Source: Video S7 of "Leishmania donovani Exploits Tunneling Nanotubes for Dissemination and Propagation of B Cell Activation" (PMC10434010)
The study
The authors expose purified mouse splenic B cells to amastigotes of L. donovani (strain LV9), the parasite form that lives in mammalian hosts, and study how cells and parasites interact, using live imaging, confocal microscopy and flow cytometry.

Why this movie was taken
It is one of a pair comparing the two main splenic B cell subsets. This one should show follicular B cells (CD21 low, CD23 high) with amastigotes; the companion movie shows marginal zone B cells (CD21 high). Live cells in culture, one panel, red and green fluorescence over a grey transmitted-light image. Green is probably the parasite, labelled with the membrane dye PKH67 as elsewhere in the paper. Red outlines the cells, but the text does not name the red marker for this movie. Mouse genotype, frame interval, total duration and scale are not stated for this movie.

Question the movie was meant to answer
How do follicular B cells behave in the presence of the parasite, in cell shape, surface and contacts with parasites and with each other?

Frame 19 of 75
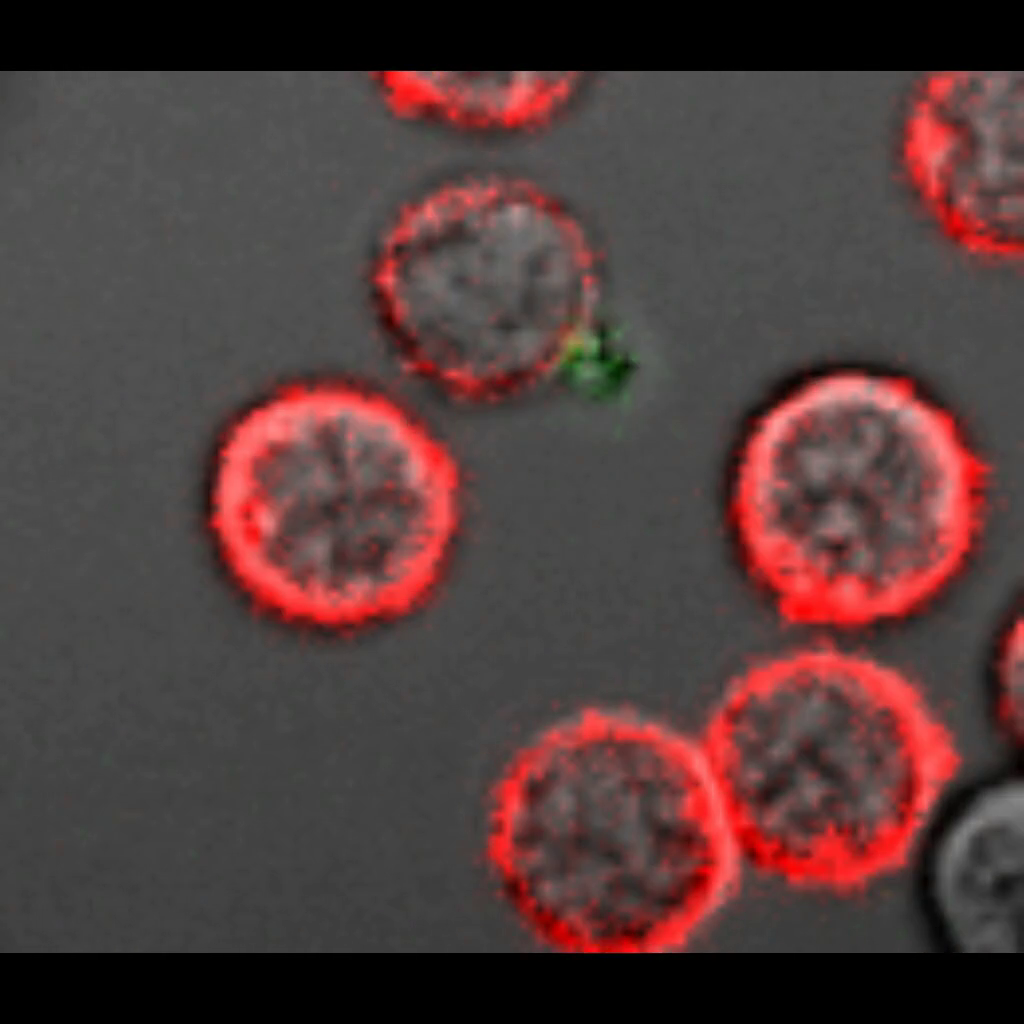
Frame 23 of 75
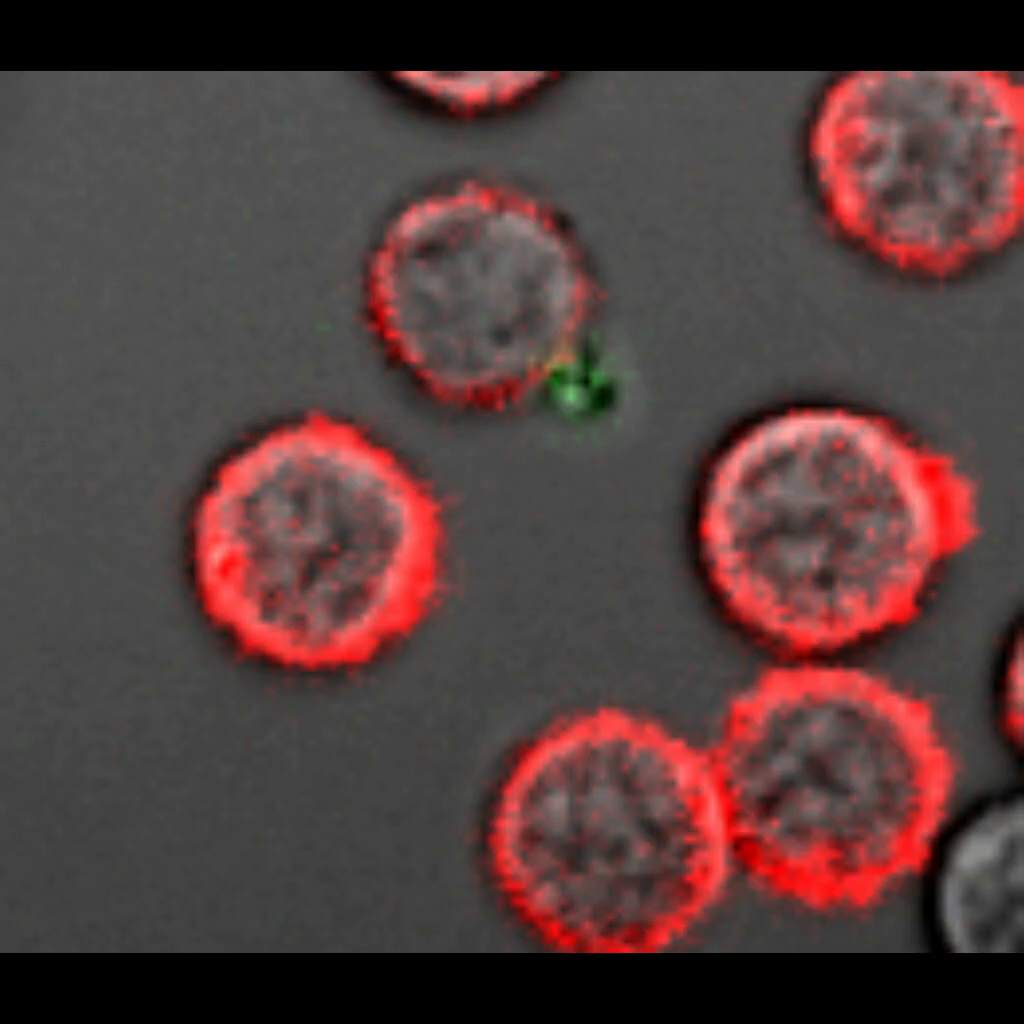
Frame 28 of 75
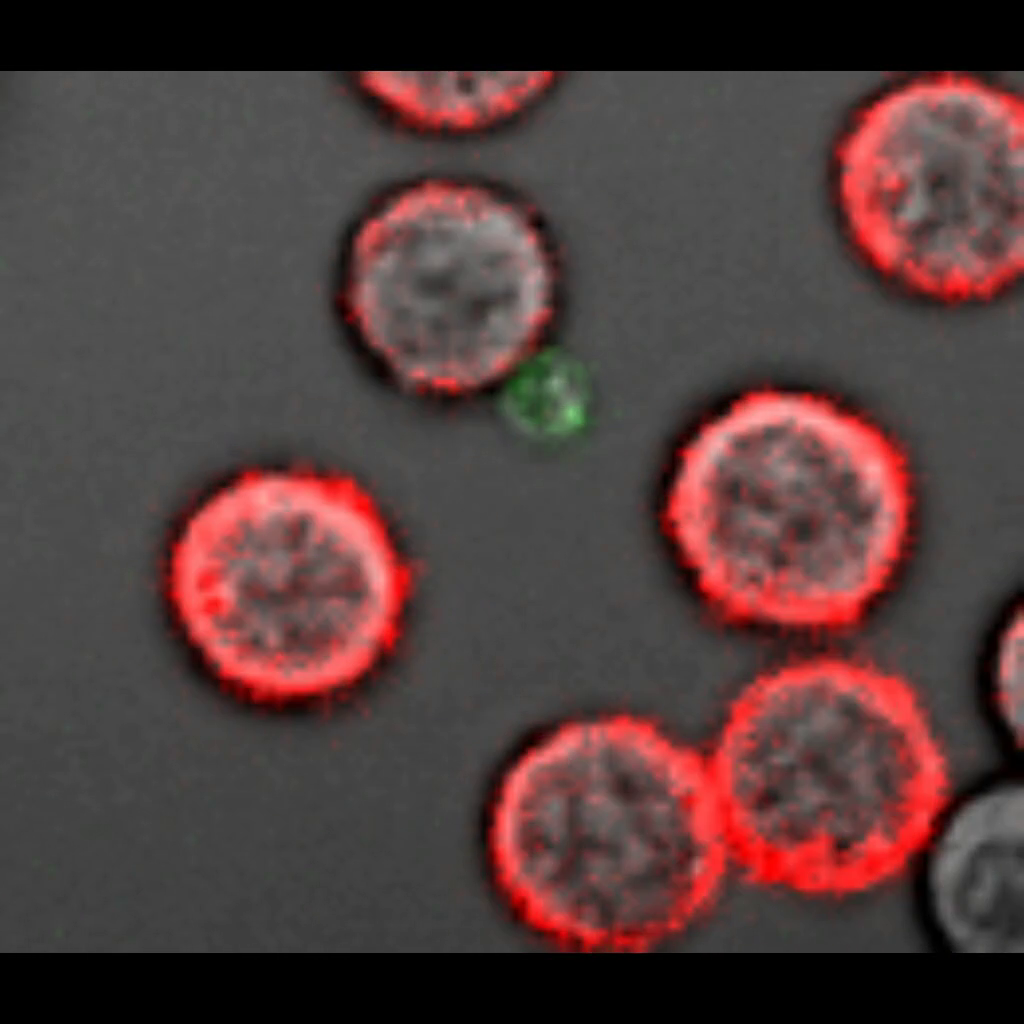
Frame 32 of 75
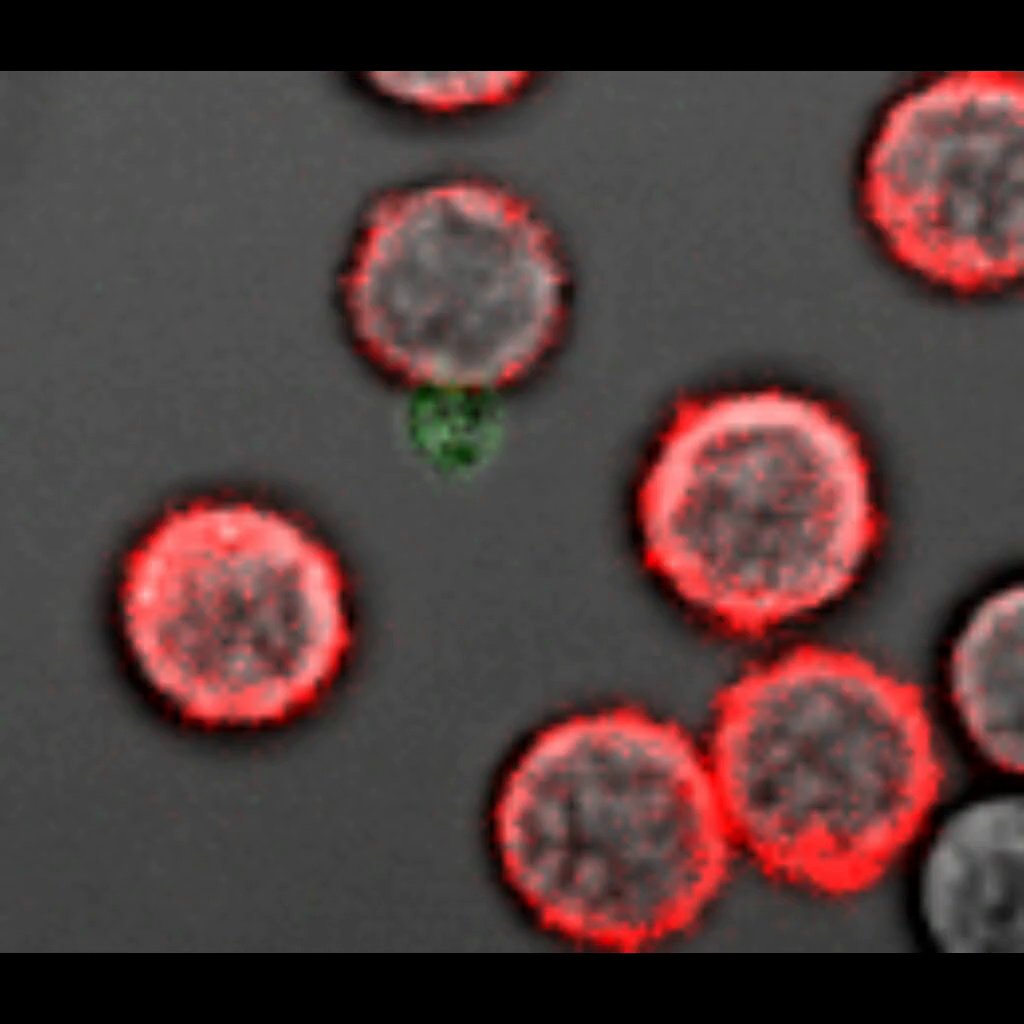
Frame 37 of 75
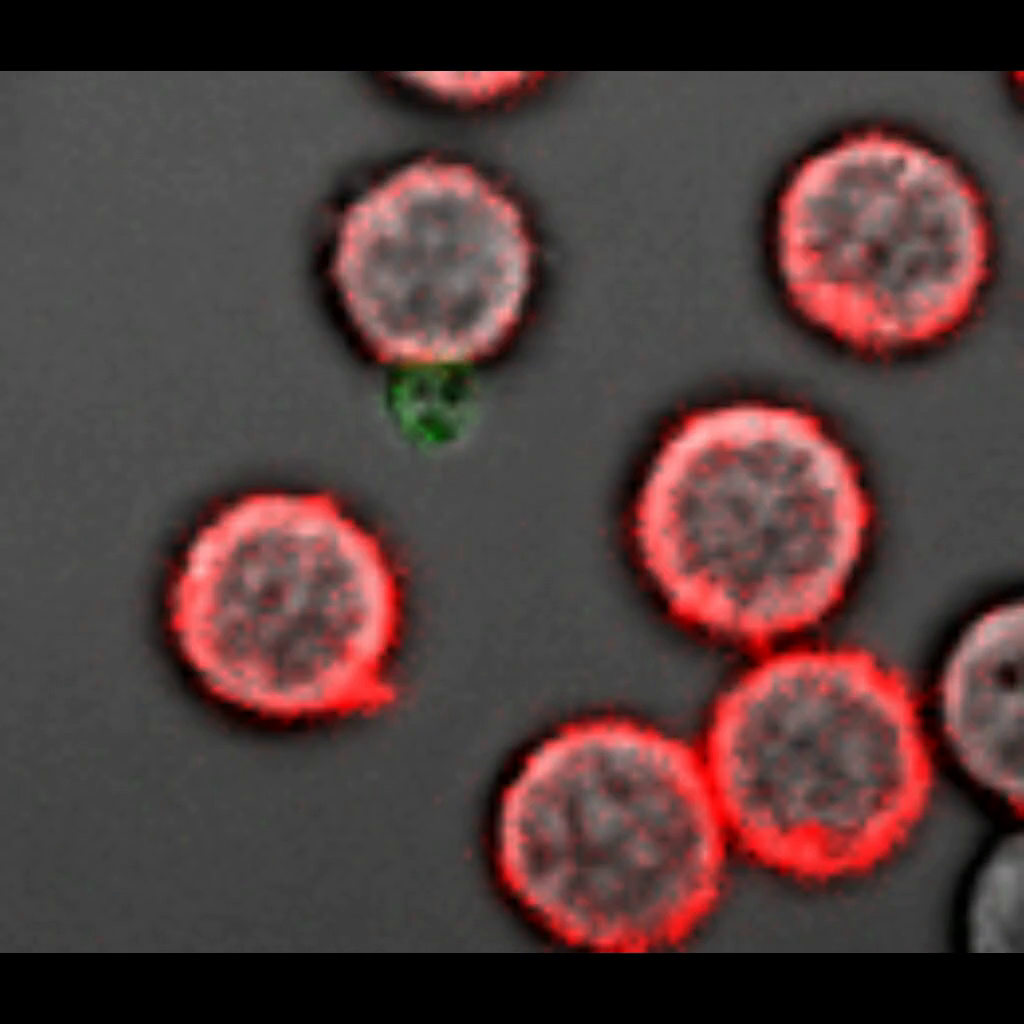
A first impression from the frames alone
A lasting surface pole that bulges, indents and flattens in a cell that hardly turns. Seen: a marker-rich patch stays at nearly the same site from about frame 15 (perhaps from frame 1, where a bump sits there). It forms an inward wedge around frames 30-45, later a broader crescent (about 48-56), then thickens again late on. Other B cells lose their projections within a few frames. Known: lymphocytes can hold caps and uropods, and crosslinking antibodies can induce caps. Inference: an inward wedge does not fit a simple outward ruffle. It could be a membrane reserve, a cap, an endocytic or Golgi-side nuclear indentation, or an arrested uropod in a cell anchored by its partner. No parasite touches it.

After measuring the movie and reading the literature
A lasting thick side on paired B cell
One B cell stuck to a neighbour keeps a thick, brightly stained zone just under one side of its surface for the whole film, but at least one freely moving B cell in the same film does too, so it is more likely ordinary cell layout or viewing geometry than a special structure.

What decides this finding cannot be tested here: there is no nuclear dye, no z-stack and no named red marker. The cause is therefore inferred.

What is seen is solid for one cell. The upper cell of the pair, A, carries a red zone beneath its lower rim that tracks as one object for 68 frames, at a mean angle of 88° with constancy 0.98. It is already there at frame 9; before the refocus it cannot be judged. A hardly turns: its texture correlates at 0.84 between frames, its partner's at 0.86, free cells' at 0.39-0.49. The zone reaches deepest around frames 38-45, about 0.6 of the radius, and ends at 0.43, so a late net thickening is not found, and the outline does not bulge lastingly.

The contrast that made it interesting fails. The first reader compared an interior zone with outward projections of neighbours. Measured alike, a fixed zone is present in 2 of 5 cells, A and the free cell F; C has one on and off; D's wanders; B's is the contact itself. The zone also lies about 70° from the partner, not opposite it. Neither pairing nor a touching parasite is required, although no parasite-free control exists for this label.

I favour the wider cytoplasmic side beside an off-centre nucleus, at about one in two. In A and F the unlabelled centre is steadily displaced away from the zone, and a darker line in transmitted light marks its inner edge in 68 of 69 and 31 of 40 frames. Several results go against it. C and D lack that line. The zone follows the cell's texture only weakly (0.22-0.42). F keeps its zone direction although its texture changes, so anchoring is not needed for persistence. The four usable zones all lie within one 76° arc, which suggests a shared tilt or optical bias, and A's depth varies slowly with a focus proxy (-0.36). Viewing geometry thus remains a serious rival; a cap or internalised label is also possible.

Two marginal zone cells in the companion movie lack such zones, but imaging differs and this says nothing firm about subsets.

The source paper uses this movie only to contrast protrusion-making subsets, and none of its six figures shows the zone. The nearest work opened, PMC4802043, describes an actin pool around a nucleus-tethered centrosome in resting B cells. What remains new is a time course in one cell of an unidentified compartment, a small result.

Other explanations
1) Tilt, focus, oblique membrane or a shared optical bias (about 28%). For: single plane; texture-zone coupling is weak; mean patch directions of the four cells not dominated by contact all lie between 88° and 164° (A 88, D 96, F 141, C 164), a clustering with roughly 4% chance for four random directions (my calculation). Against: directions still differ by up to 76°; frame-to-frame depth changes of A, F, C are uncorrelated (-0.06, -0.02, -0.01). Slow correlations exist: A-F 0.29, A-C -0.39, A depth against halo proxy -0.36, so focus may contribute to A's slow depth change.
2) Antibody-induced cap or endocytosed label (about 13%). For: one-sided, interior, lasting. Against: the rest of the rim stays labelled, the patch does not condense; the marker is unnamed.
3) Arrested uropod or membrane reserve (about 5%). Against: no lasting bulge.
4) Polarity imposed by partner or parasite (about 4%). Against: about 70° from the contact, no parasite seen touching A, free F has it. No parasite-free control exists for this label.

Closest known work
Nearest: PMC4802043 (opened in passages). Same: resting B lymphocytes carry a one-sided internal organisation, an Arp2/3 and F-actin pool round a nucleus-tethered centrosome. Differs: specific stains for actin and the centrosome; it does not follow a rim-side red zone. What is left as new is only a time course of such a zone in one paired cell, with the compartment unidentified.
PMC9398492 (opened in passages): normal resting B cells show diffuse IgM; unmutated IgM CLL cells show patches and caps. Mild evidence against a spontaneous receptor cap.
PMC5732150 (search abstract only): CD44 capping in B lymphocytes.
PMC10434010 (source, opened): does not report it.

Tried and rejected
First circle tracking was pulled toward the touching partner; refitted without neighbour directions. B's apparent zone at about 330-340° coincides with the contact and was discounted. F's large outer values after frame 57 occur when D is close and were discounted. D's long runs merge wide, shifting regions, so it is not counted as fixed. Shared focus jitter was tested. Anchoring as the reason for persistence was weakened by F. Eight literature searches found no paper describing this zone.

